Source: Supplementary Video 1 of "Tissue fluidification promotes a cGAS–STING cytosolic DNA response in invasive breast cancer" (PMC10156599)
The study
The authors use human breast epithelial cell lines that express RAB5A, a small G protein that regulates endosome biogenesis, when doxycycline is added. They ask how the physical state and collective movement of packed epithelial cells relate to the cells' gene expression and nuclei.

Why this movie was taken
It is part of the tests of cell density. The cells are MCF10.DCIS.com, an oncogenic H-RAS-expressing variant of MCF10A used as a model of ductal carcinoma in situ, grown in a 12-well plate. Top row: control (CTR). Bottom row: RAB5A-expressing cells (RAB5A). The four columns are labelled 25000, 50000, 100000 and 200000 from left to right, apparently the number of cells seeded (the unit is not given). The images are greyscale transmitted light, apparently phase contrast, with no fluorescent marker. One picture every 15 min for 48 h (193 frames); no clock is printed. Scale bar 150 µm. The movie was also used to measure average migration speed.

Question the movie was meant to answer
How do control and RAB5A cells move at different seeding densities, and does density matter?

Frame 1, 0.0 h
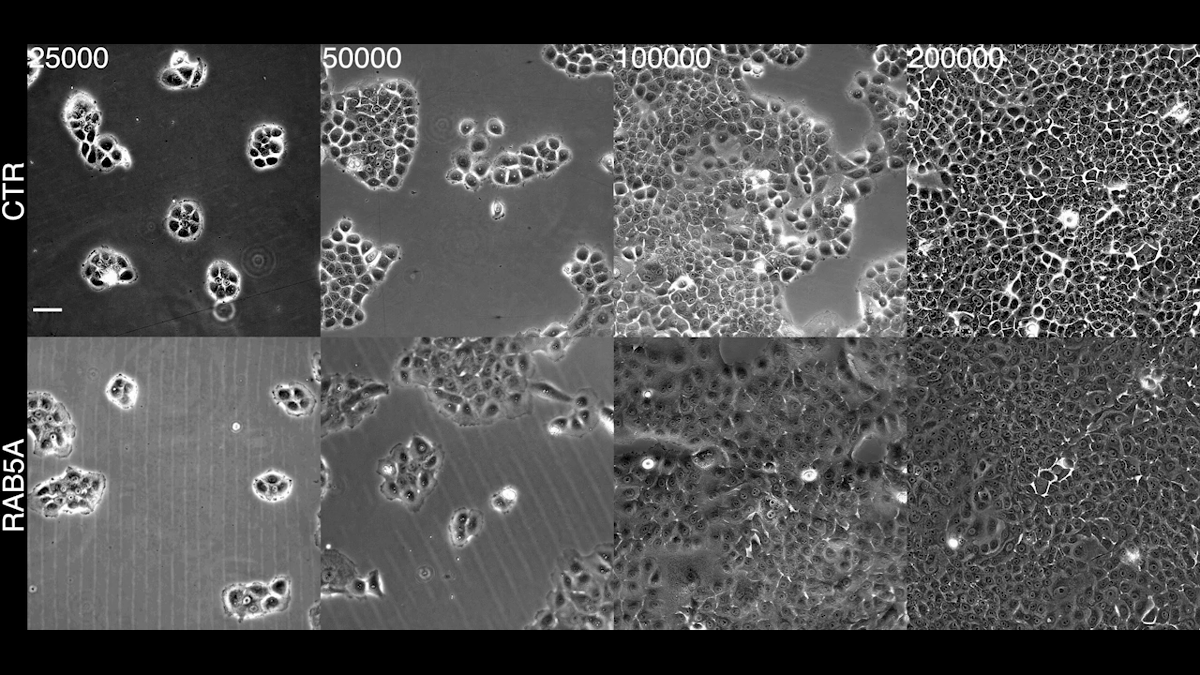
These breast epithelial cells hold together through cell–cell junctions, pull on the substrate through adhesions, and move by pushing out actin-rich lamellipodia at free edges or under their neighbours. As they crowd, proliferating sheets of such cells normally slow and become caged by their neighbours, a transition called jamming. RAB5A drives early endosome formation; in earlier work on related monolayers, raising it sped up endocytosis and junction turnover, promoted protrusions and restored collective flow. The density series tests whether that effect needs packed neighbours.

At the two lower densities the cells already sit in cohesive islands, with much free substrate to move into. Control islands are compact, their thick cells outlined by bright phase halos, whereas many RAB5A islands carry a thin, ruffled lamella around the rim, suggesting that the protein is already expressed and favours spreading. At 100000, control cells still border large gaps, while RAB5A cells cover nearly everything. At 200000 both are essentially confluent; control borders are bright and RAB5A cells look flatter, though illumination differs between wells. The few bright, rounded cells could be dividing, dying or extruded. A single frame cannot show speed, so whether either sheet is jammed remains open.

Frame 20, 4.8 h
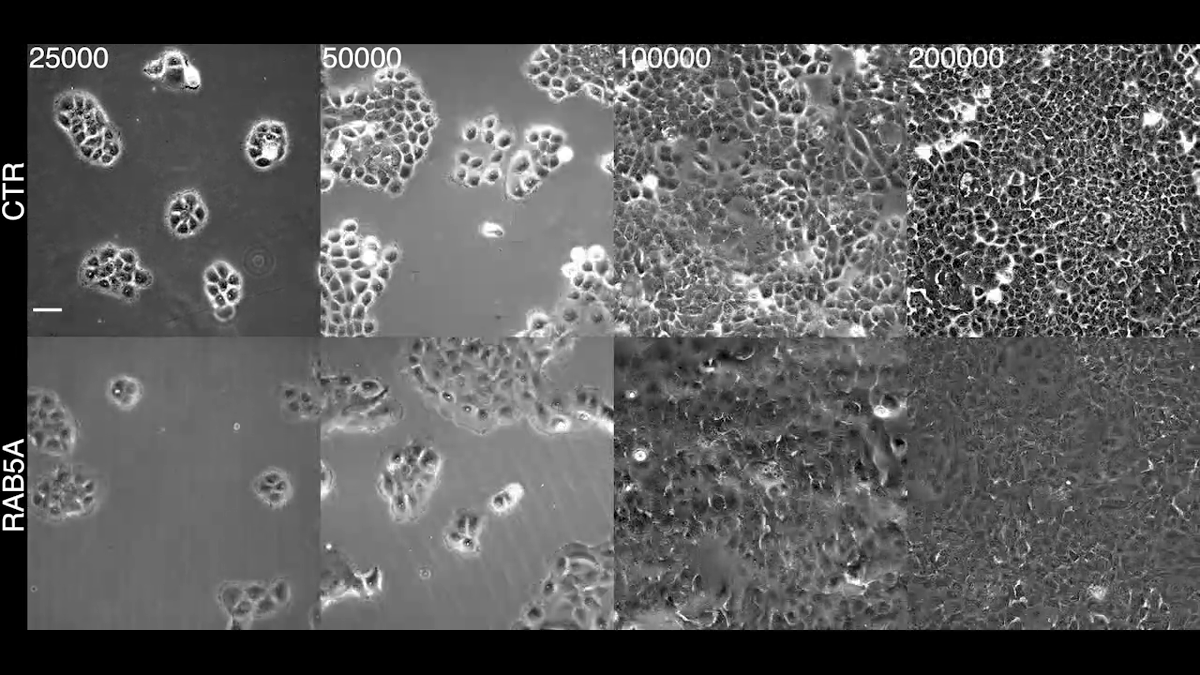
RAB5A cells at 200000 already stream as one sheet. Rounded bodies and a very flat cell travel side by side by about eight cell diameters in the first 3.3 h, roughly 2.5 diameters per hour, and the sheet then turns onto a new heading. RAB5A is known to induce such streaming in otherwise jammed monolayers of these cells (PMC12442610). At 100000 RAB5A cells also move fast, but back and forth, so they gain less net distance. Short bright arcs appear in both sheets, probably protrusions slipping under neighbours, although a contrast change contributes.

Control cells at 200000 keep polygonal outlines and creep at about half a diameter per hour, so they are slower but not arrested. At 100000 control cells spread as a joined sheet into free space: the gaps are still several cells wide at 3 h, slits by about 4 h and small remnants at 4.8 h. Edge lamellipodia probably pull followers through junctions, and cells along the closing gap look elongated.

Isolated islands travel little. One bent control island rounds up, as expected if junctional tension compacts it, while at 50000 a control row splits. RAB5A islands ruffle at their rims without much net advance.

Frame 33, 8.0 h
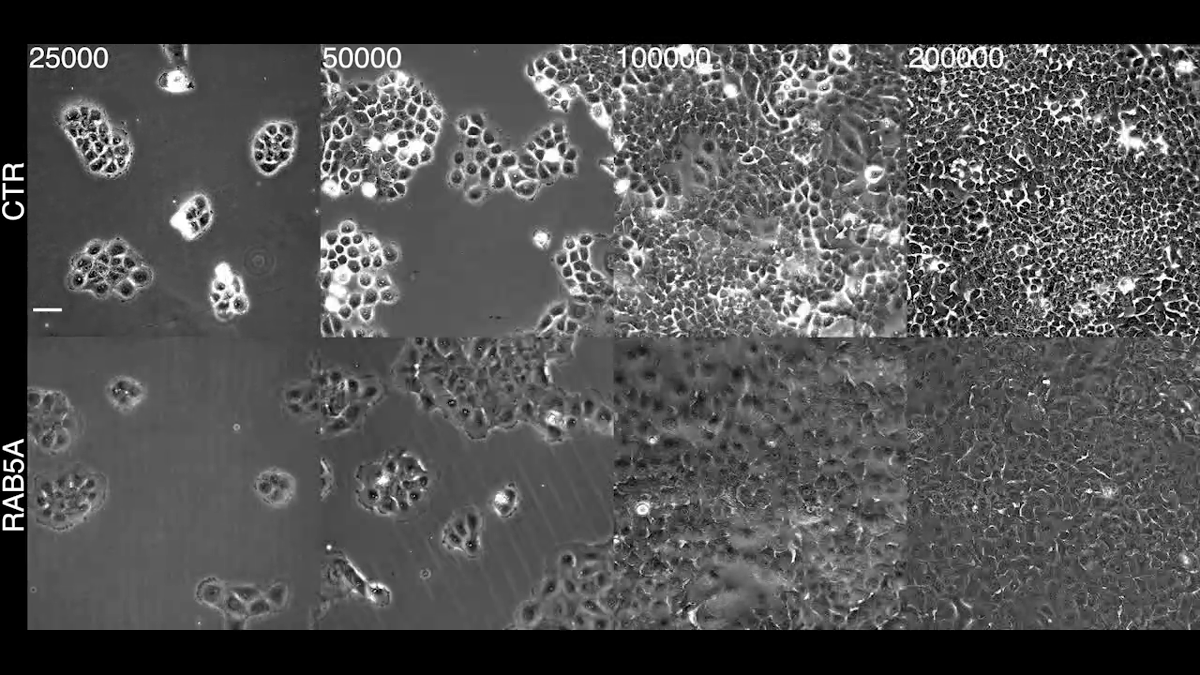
The dense RAB5A sheets are flowing. At 200000 a bright rounded body advances steadily by about eight cell diameters, and the surrounding texture moves with it, so it is carried by its neighbours instead of drifting alone. At 100000 two rounded bodies several cells apart move in parallel by about three diameters, in nearly the opposite direction to the flow at 200000, which argues against a shared stage drift. The bright arcs keep rearranging, as expected if RAB5A sustains protrusion and junction turnover.

Control cells at 200000 also move together, but by only about two cell diameters, several times less than RAB5A cells in the same time. Packing alone has therefore not caged them yet.

Control islands are probably proliferating: cells round up brightly and most flatten again within about an hour, suggesting mitosis, although longer-lasting bright cells could be dying. At 50000 the split control clusters rejoin into one band, so new junctions can form after separation.

A RAB5A island there stretches, then becomes rounder and flatter with a broad lamella by 6.5 h, reshaping more than travelling.

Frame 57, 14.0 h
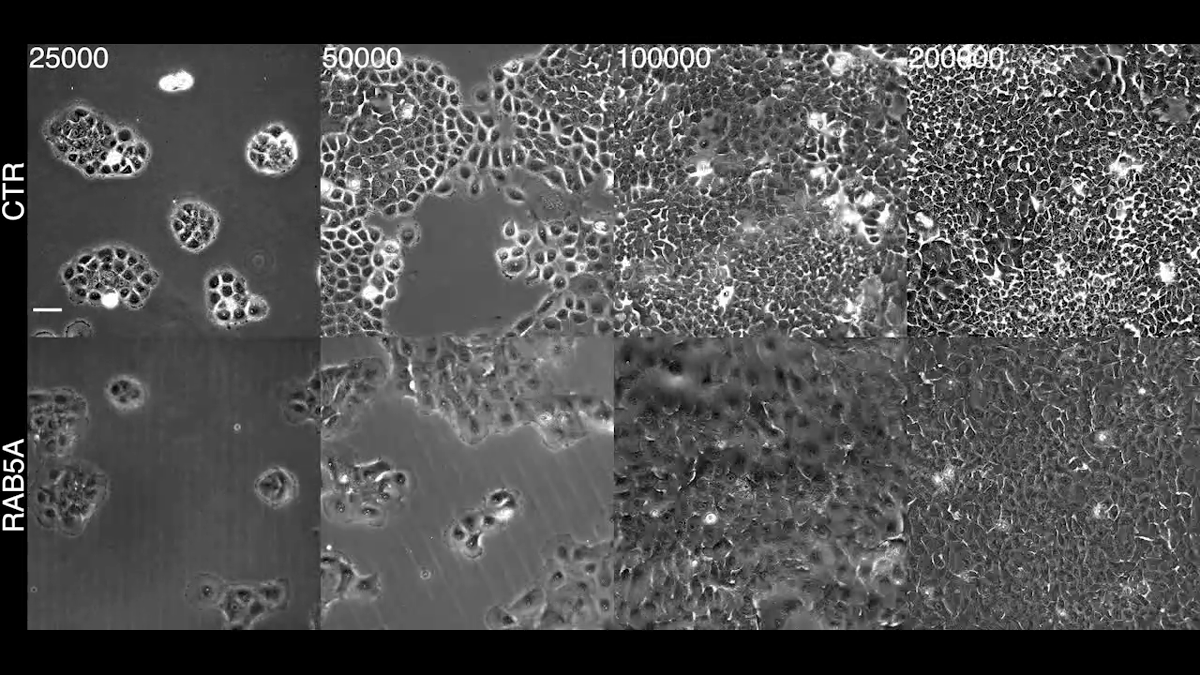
Control cells at 200000 are not caged yet: their crowded sheet now flows as a unit. A clump of bright cells and the polygons around it travel about five cell diameters between 8 and 13 h, fastest at 9–12 h at about one diameter per hour, while another bright cluster at the edge of the stream shifts much less. Control cells at 100000 also stream, by about four diameters, carrying their flat patch some way. Smaller cells fill former patches of large cells there, so the sheet is crowding while it moves.

RAB5A cells at 200000 still move about twice as fast. Their flow slows and changes heading near 10 h, and several well-separated bright bodies are then carried the same way at nearly two diameters per hour. RAB5A cells at 100000 flow at a similar pace. RAB5A therefore strengthens collective motion here; it is not the only condition that has it.

The control cells at 50000 are turning islands into one sheet. Cells divide and spread at the rims until islands touch at about 10–11 h, and by 14 h the junction is a broad bridge of elongated cells, probably stretched by lamellipodia and by tension across new contacts.

RAB5A islands move somewhat: at 50000 one reshapes and shifts by a cell or two, and two small clusters join by 13 h.

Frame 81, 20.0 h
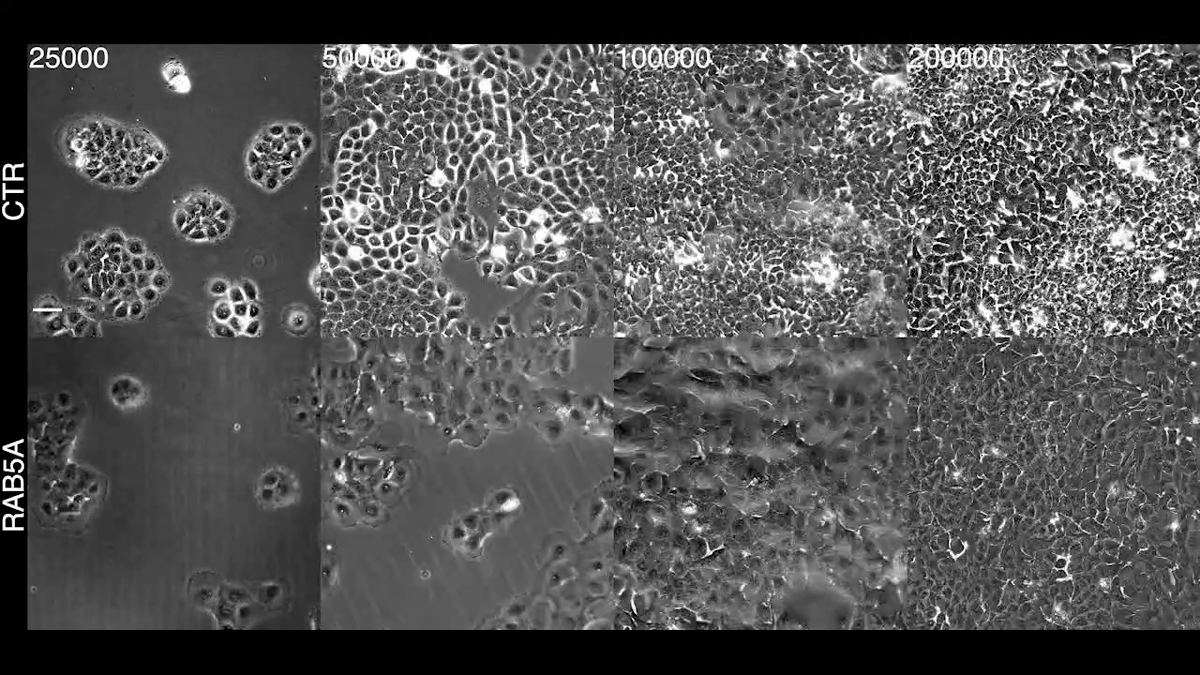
RAB5A cells at 200000 make their longest straight run, about nine cell diameters in 6 h, with almost the whole sheet sharing one heading. RAB5A cells at 100000 keep moving but change direction: a bright body goes one way and then comes back, so a small net shift hides a long path, and long parallel streaks suggest aligned, sheared cells.

Control cells at 200000 meanwhile slow sharply, to about 0.4 diameter per hour and little more than one diameter of net travel, so their flow is dying out as they crowd. In other epithelia speed likewise falls as density rises (PMC7404176). More bright rounded cells gather there, consistent with division, extrusion or piling up. Control cells at 100000 slow more gradually.

Control cells at 50000 are sealing their remaining gap, leaving only a small opening by 20 h. A few cells detach into it around 15–16 h and are soon taken back by the advancing sheet. Many cells round up near the margin around 18 h, probably partly from division. Neighbours crowd in on one very flat cell, which becomes narrow.

RAB5A cells at 50000 barely advance their main front despite its wide lamella, so RAB5A does not speed the filling of open space here. At 25000, two RAB5A islands join.

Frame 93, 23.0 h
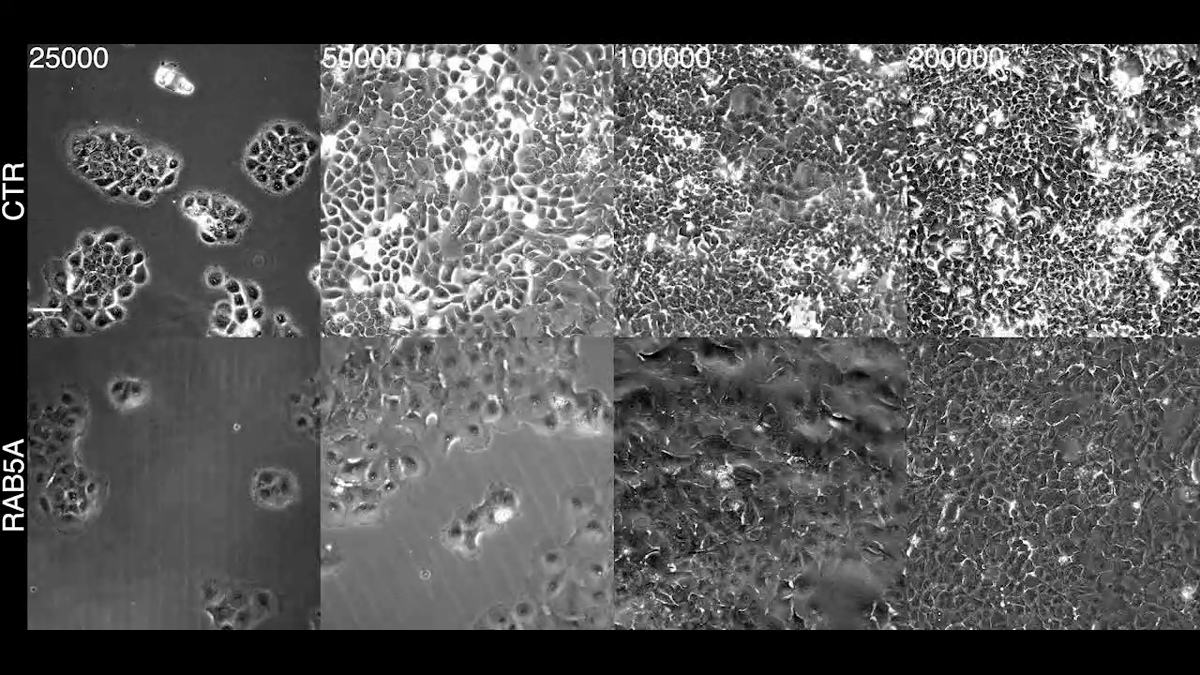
Control cells at 50000 finish closing their gap. It shrinks to a slit by about 21 h and is sealed by 21.5 h; cells along the seam then lie stretched in curved rows, as expected if newly joined edges still carry tension. Closure does not stop them: neighbours near the seam start to slide together along it, and the very flat cell is broadened, narrowed and carried toward the seam. Bright rounded cells become more numerous, probably through division and some extrusion, although brightness fluctuates.

Control cells at 200000 now shift by less than a cell diameter and those at 100000 by about one, so the densest control sheets are stalling.

RAB5A sheets keep flowing. At 200000 the sheet moves together by about three to four cell diameters, and at 100000 a bright body and a very flat cell are carried steadily by two or three, in roughly the opposite direction. At 50000, the RAB5A front still barely advances.

Control islands at 25000 stay mobile in shape: the central one elongates as a neighbour extends toward it, and a lower one loosens into a chain. A bright doublet repeatedly turns almost in place, suggesting weak spreading.

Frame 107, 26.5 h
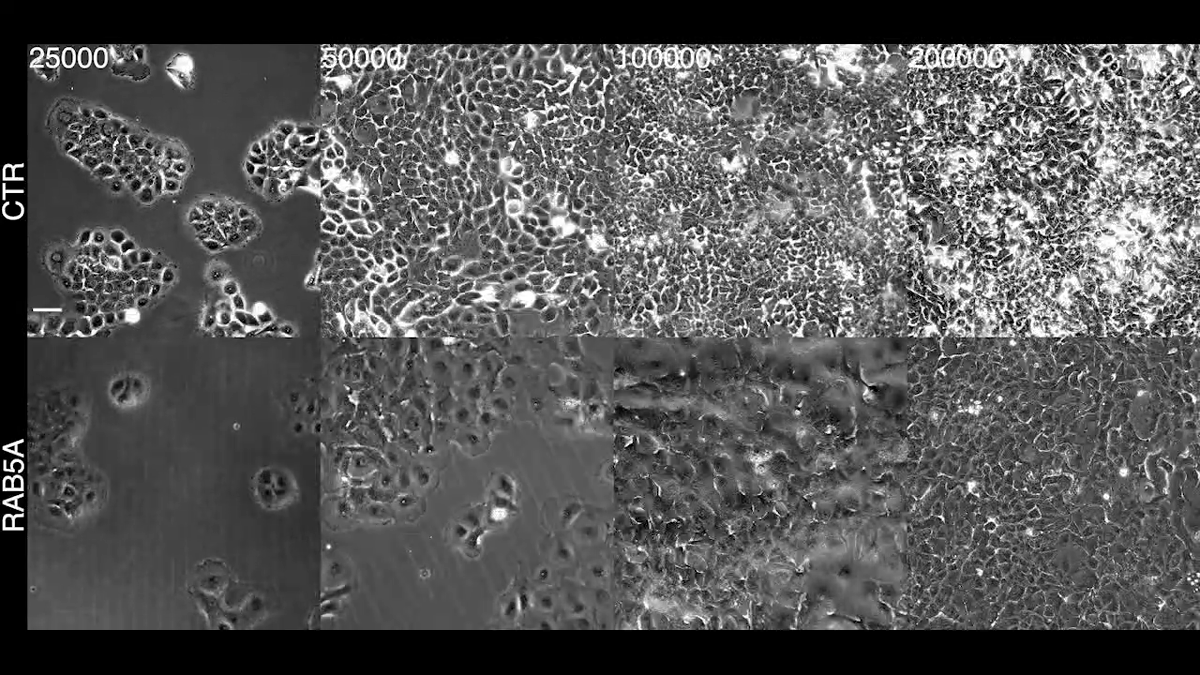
RAB5A cells at 200000 continue to flow together, though more slowly: several well-separated bright bodies drift the same way with the sheet around them, by about three cell diameters. At 100000 a bright cluster and a very flat cell advance two to three diameters, mostly the other way, making one shared stage drift an unlikely explanation. Junction turnover by RAB5A could permit this, but is not visible here.

Control cells at 100000 have largely stopped: the sheet shifts by about half a cell diameter, and a flat patch stays almost in place among small polygons, as expected of caging. At 200000 control cells are equally still, while bright areas spread and merge, consistent with piling up or extrusion.

Control cells at 50000 stream after closure. Cells across the sheet move about two diameters together and those beside the seam several, so rows there stay stretched. Rounded cells become fewer and many cells look smaller, suggesting that divisions have partly been absorbed.

Control islands at 25000 remain plastic: the central one rounds into a compact oval, while the upper one lengthens behind a broad lamella. RAB5A cells at 50000 reshape with little net advance.

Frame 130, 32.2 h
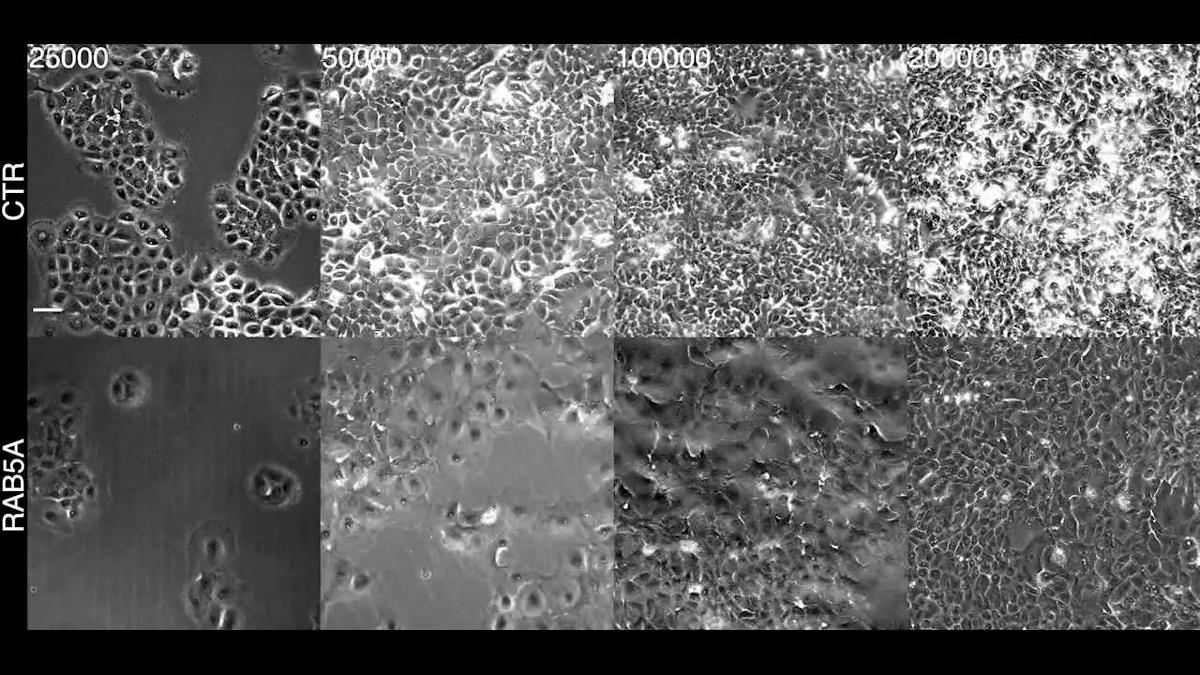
Control islands at 25000 are now repeating the route to confluence already taken at 50000. The right-hand island reaches the central oval by about 28.5–29.5 h and they stay joined, while the two lower islands meet at about 31–32 h. Rim spreading, probably with added cells from division, brings the edges together, and new junctions then hold the groups. RAB5A islands at 25000 reshape but barely expand, consistent with weaker net growth as well as little advance.

RAB5A cells at 50000 are now gaining ground: the sheet edges spread, and the small central cluster shifts and flattens to help bridge the gap, although low contrast obscures its contacts.

RAB5A cells at 200000 are slowing, to about 0.4 cell diameter per hour, and their flow is less uniform: a flat cell travels about four diameters while a bright cluster moves less than one. RAB5A cells at 100000 slow too, and their streaks reorganize obliquely. Even with RAB5A, motion therefore fades with time in packed sheets.

Control cells at 100000 and 200000 stay almost still, and the flat patch keeps its place. Control cells at 50000 slow and lose much of their stretched alignment along the seam, suggesting that tension relaxes through rearrangement and division.

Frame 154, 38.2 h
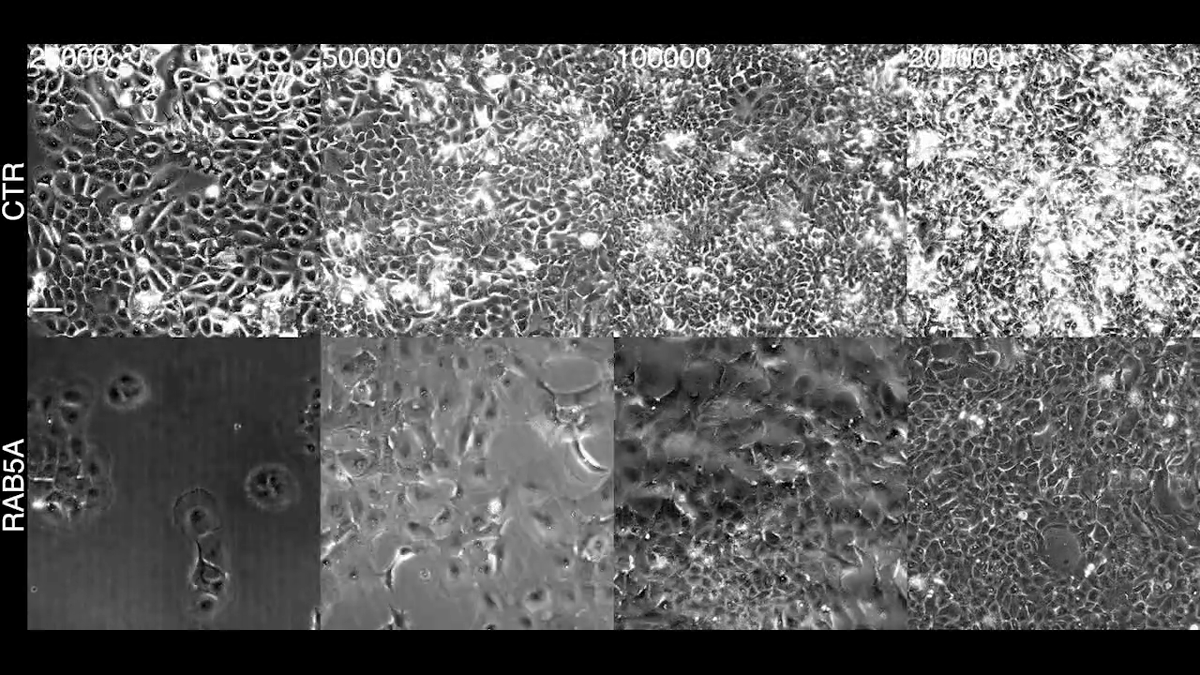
Control cells at 25000 complete the route to confluence. They first fill the lower bay by about 34 h, then enclose the remaining space and shrink it to a small triangle by 37 h. By 38.2 h it is essentially sealed, with broad, stretched cells across the last opening. The sheet speeds up as it closes, shifting about three cell diameters and increasingly as one body, so edge crawling and tension through new junctions probably act together with added cells.

The older control sheets go the other way. At 50000 cells still shift by one or two diameters but are slowing, and at 100000 and 200000 they hardly move, with the flat patch at 100000 in place. Streaming around closure is therefore followed by arrest as cells crowd.

RAB5A cells at 50000 clearly gain ground: very thin cells widen the bridge, cover most of the lower gap and narrow the main one. Their large, flat shapes suggest spreading more than crowding. At 25000, RAB5A islands stay sparse; one small cluster stretches into a chain.

RAB5A cells at 200000 shift by about two cell diameters, now back the other way, and a flat cell or patch there enlarges as it goes while a bright row moves less. Their motion is slow and uneven, but still exceeds that of control cells at the same seeding.

